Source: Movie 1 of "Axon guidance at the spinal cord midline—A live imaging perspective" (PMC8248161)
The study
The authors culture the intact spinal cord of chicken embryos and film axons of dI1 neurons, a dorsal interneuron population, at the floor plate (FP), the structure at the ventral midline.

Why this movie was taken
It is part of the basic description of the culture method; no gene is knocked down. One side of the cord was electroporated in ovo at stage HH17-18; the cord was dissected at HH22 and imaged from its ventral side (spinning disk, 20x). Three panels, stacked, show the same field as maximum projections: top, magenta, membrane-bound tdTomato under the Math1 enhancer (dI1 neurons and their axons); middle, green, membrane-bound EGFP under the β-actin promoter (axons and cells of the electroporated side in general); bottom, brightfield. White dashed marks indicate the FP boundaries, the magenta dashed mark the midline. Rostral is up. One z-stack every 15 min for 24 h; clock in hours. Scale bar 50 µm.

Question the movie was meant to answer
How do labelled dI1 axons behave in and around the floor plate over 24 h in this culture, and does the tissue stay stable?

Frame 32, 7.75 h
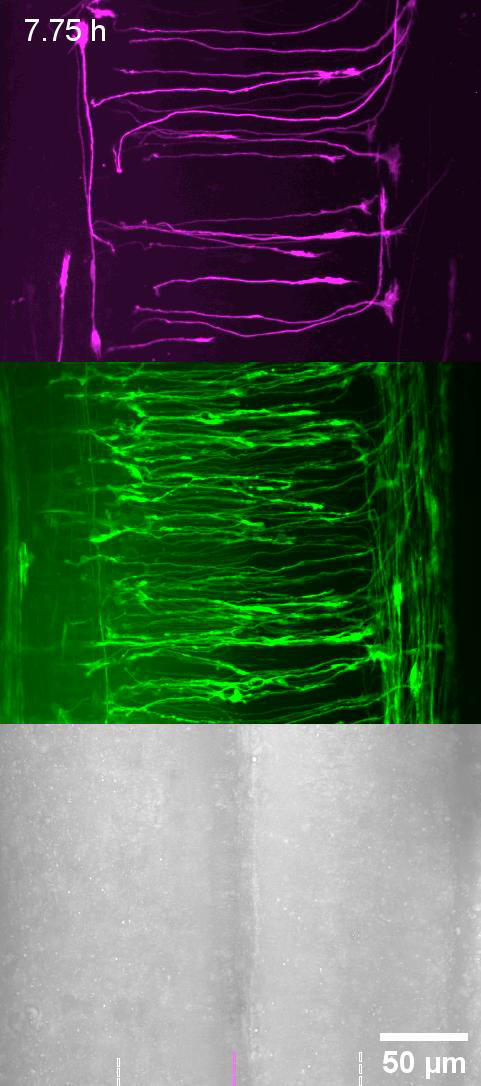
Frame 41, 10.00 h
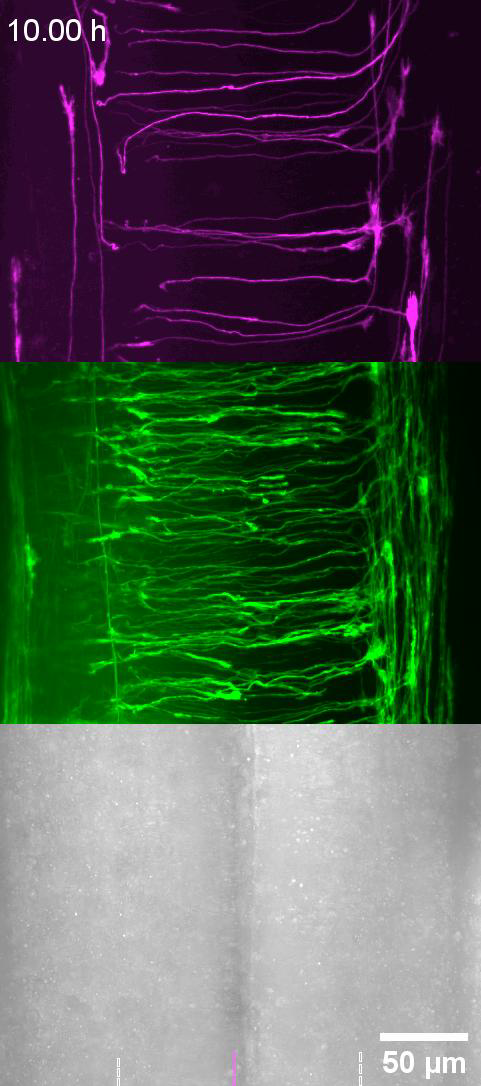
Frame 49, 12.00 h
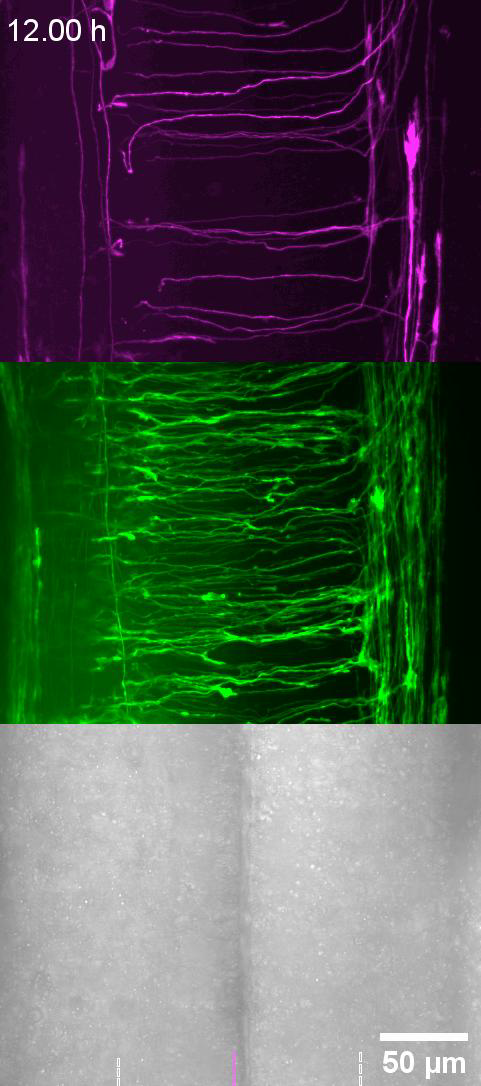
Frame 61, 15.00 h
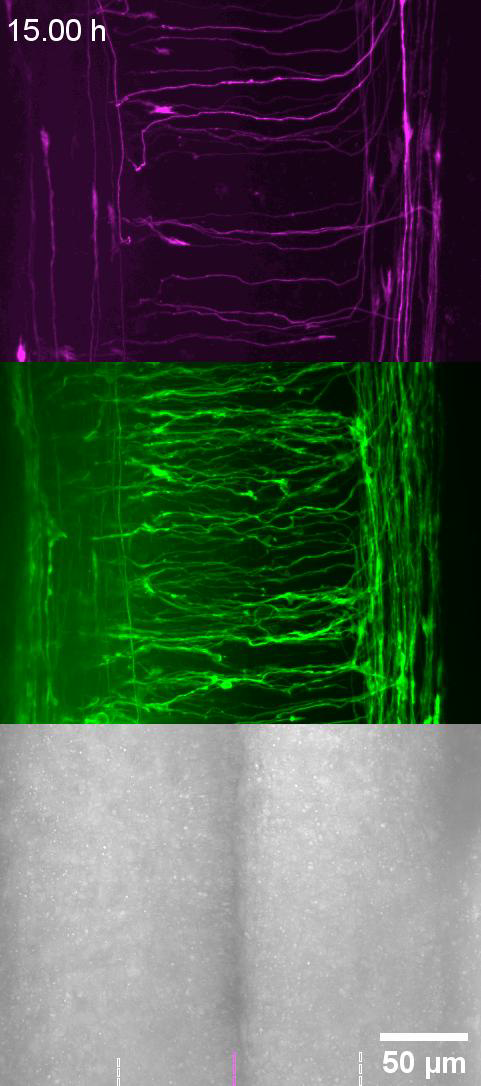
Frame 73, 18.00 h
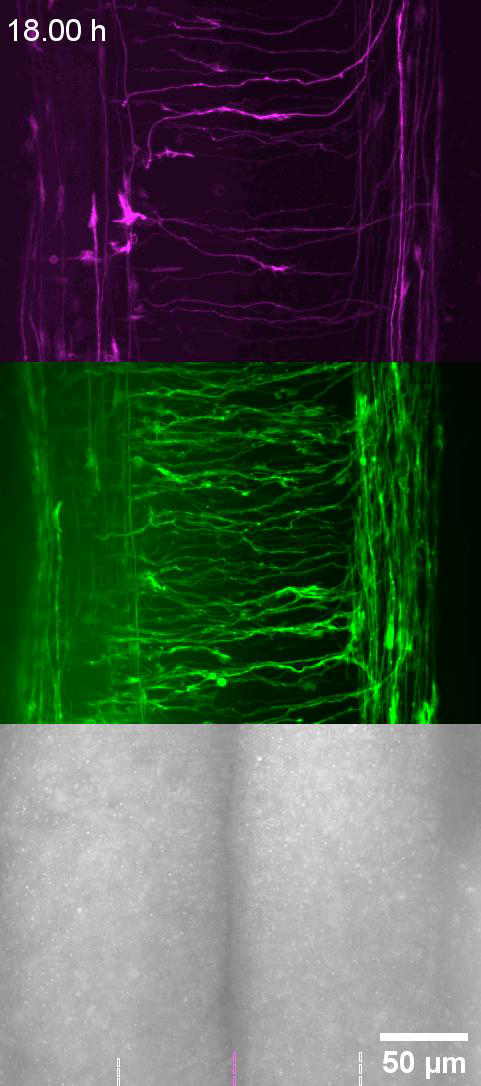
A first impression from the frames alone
A caudally growing dI1 axon stalls, makes a U, gains a rostral process from its shoulder and loses its caudal limb. Seen: the descending cone stops near 9.5 h, a recurved limb appears and fades, another process rises from the shoulder from about 10.75 h, and the caudal end is free by 13 h and draws back by 13.75 h. Inference: a polarity error is corrected by stabilising a rostral branch and pruning the wrong limb, instead of steering the original tip. This would suggest that rostrocaudal cues can act on the shaft. A second axon lying against the first could mimic the rostral branch.

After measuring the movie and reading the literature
Misdirected axon seems to regrow from its bend
In one event in a living chick spinal cord, a nerve fibre that had turned tailward beside the midline tissue stalled, a new process appeared at its bend, and about 2.5 hours later the roughly 43-micrometre tailward stretch was withdrawn; whether both belong to one fibre, and where the new process went, could not be proven.

What could not be tested comes first: there is no z-stack to prove that the pieces belong to one axon, the field above the movie's edge is seen at one time point only, and nothing was perturbed. This is one event (n = 1) in one cord.

Seen: a dI1 axon reaches the ipsilateral floor-plate border at 7 h, probes toward the floor plate at 8 h, then turns caudally. It grows about 43 µm at roughly 35 µm/h and stops at 9.75 h against a longitudinal axon. A short recurved limb appears at 10.25-10.75 h and largely disappears. A process appears at the bend at 10.5 h, with a wide bright mass at the top edge until 12.25 h. The caudal limb remains until 12.75 h, is free at 13.0 h and withdraws tip-first by 13.75 h. A clean corner between lateral shaft and new process stays for hours. The observation is confirmed with small timing corrections.

Inferred: one axon replaced its misrouted end (about 75%). The lasting two-way corner and lack of an incoming cone favour this. Against it, the first line spans bend to frame edge in one 15-min step, a swelling sits just below the bend at that moment, and a second fine axon reaches the bright mass in Figure 6a. A delayed split of the original cone is possible.

The first reader proposed correction of a rostrocaudal error. Figure 6a, the same cord at 12 h with a wider field, suggests instead that the process rises only about 20 µm and turns into the floor plate; the mass leaves the movie edge at 12.5 h. Floor-plate entry is about 50% likely, because the second axon could account for it.

Counts limit the claim. Of four caudal axons followed on the entry side, one lost its limb and three kept it while in view, one of these fading in the measurement by 12 h. Other movies give 0 of 2 for the full sequence and 1 of 2 for a transient recurved limb. Cues acting on the shaft are untested.

The source shows the U unremarked in Figures 3a and 6a and describes transient cone splitting inside the floor plate. Live correction of stray axons is known in zebrafish, by retraction then redirection. What may be new is the order, replacement about 2.5 h before withdrawal, in a single axon at the entry border: a new case of a known kind.

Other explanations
1. Two axons: the rostral process is a second or follower axon and the first simply retracted. For: projection, second fine axon in Figure 6a, swelling at the bend, line complete within one frame. Against: lasting two-way corner, no stub, no incoming cone seen. About 22%.
2. Ipsilateral dI1 axon correcting caudal to rostral growth (first reader). For: ipsilateral rostral Math1 axons exist here. Against: apparent corner into the FP, early FP probing. About 35% as the fate.
3. Persistent split of the original cone, not new outgrowth at the bend. For: protrusion at 8.25-8.5 h; 80% of dI1 cones split transiently in the FP. Against: nothing visible there 9.0-10.25 h, but a thin process could be below detection. About 30%; a variant of the main reading.
4. Caudal limb left focus or bleached. Against: moving tip, neighbours keep their signal. About 3%.
5. Limb pulled off or snagged on the neighbouring longitudinal axon as the trigger. The cone touches it from 9.75 to 12.75 h and then comes off fast. Not excluded; about 25%.

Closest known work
Nearest opened: PMC8248161 (source): dI1 cones split transiently in the FP and one branch retracts. Same: two limbs, one kept. Differs: inside the FP, at the cone, not a 43 µm limb on the entry side.
PMC2278142 (opened): zebrafish nucMLF, wild-type strays retract and redirect; one TAG-1 knockdown axon retracted and a new one emerged from the opposite side of the cell; multiple axons pruned to one never seen. Differs: retraction precedes regrowth, not from a shaft bend.
PMC3507651 (opened): fixed zebrafish CoPA errors appear uncorrected; cites Hutson and Chien 2002 for retinal error correction (not opened).
PMC9121835 and PMC10617602 (opened): same culture, caudal turns and stalling at FP exit; no such correction in the passages read.
PMC5779225 (abstract only): precocious anterior turning after Shisa2 loss.
Left as possibly new: the order (replacement before withdrawal) in one dI1 axon at the entry border.

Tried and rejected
Automatic tip tracking failed on the clock overlay. Movie 2's 3D rotations end at 8 h, before the process appears. General pruning of caudal limbs rejected: 3 of 4 followed caudal axons kept theirs while in view. The persistence measurement for the in-movie control axon holds only to 12.0 h with fading signal. EGFP is too dense to resolve identity. Searches found no closer case, but cover only titles and abstracts in open PMC.

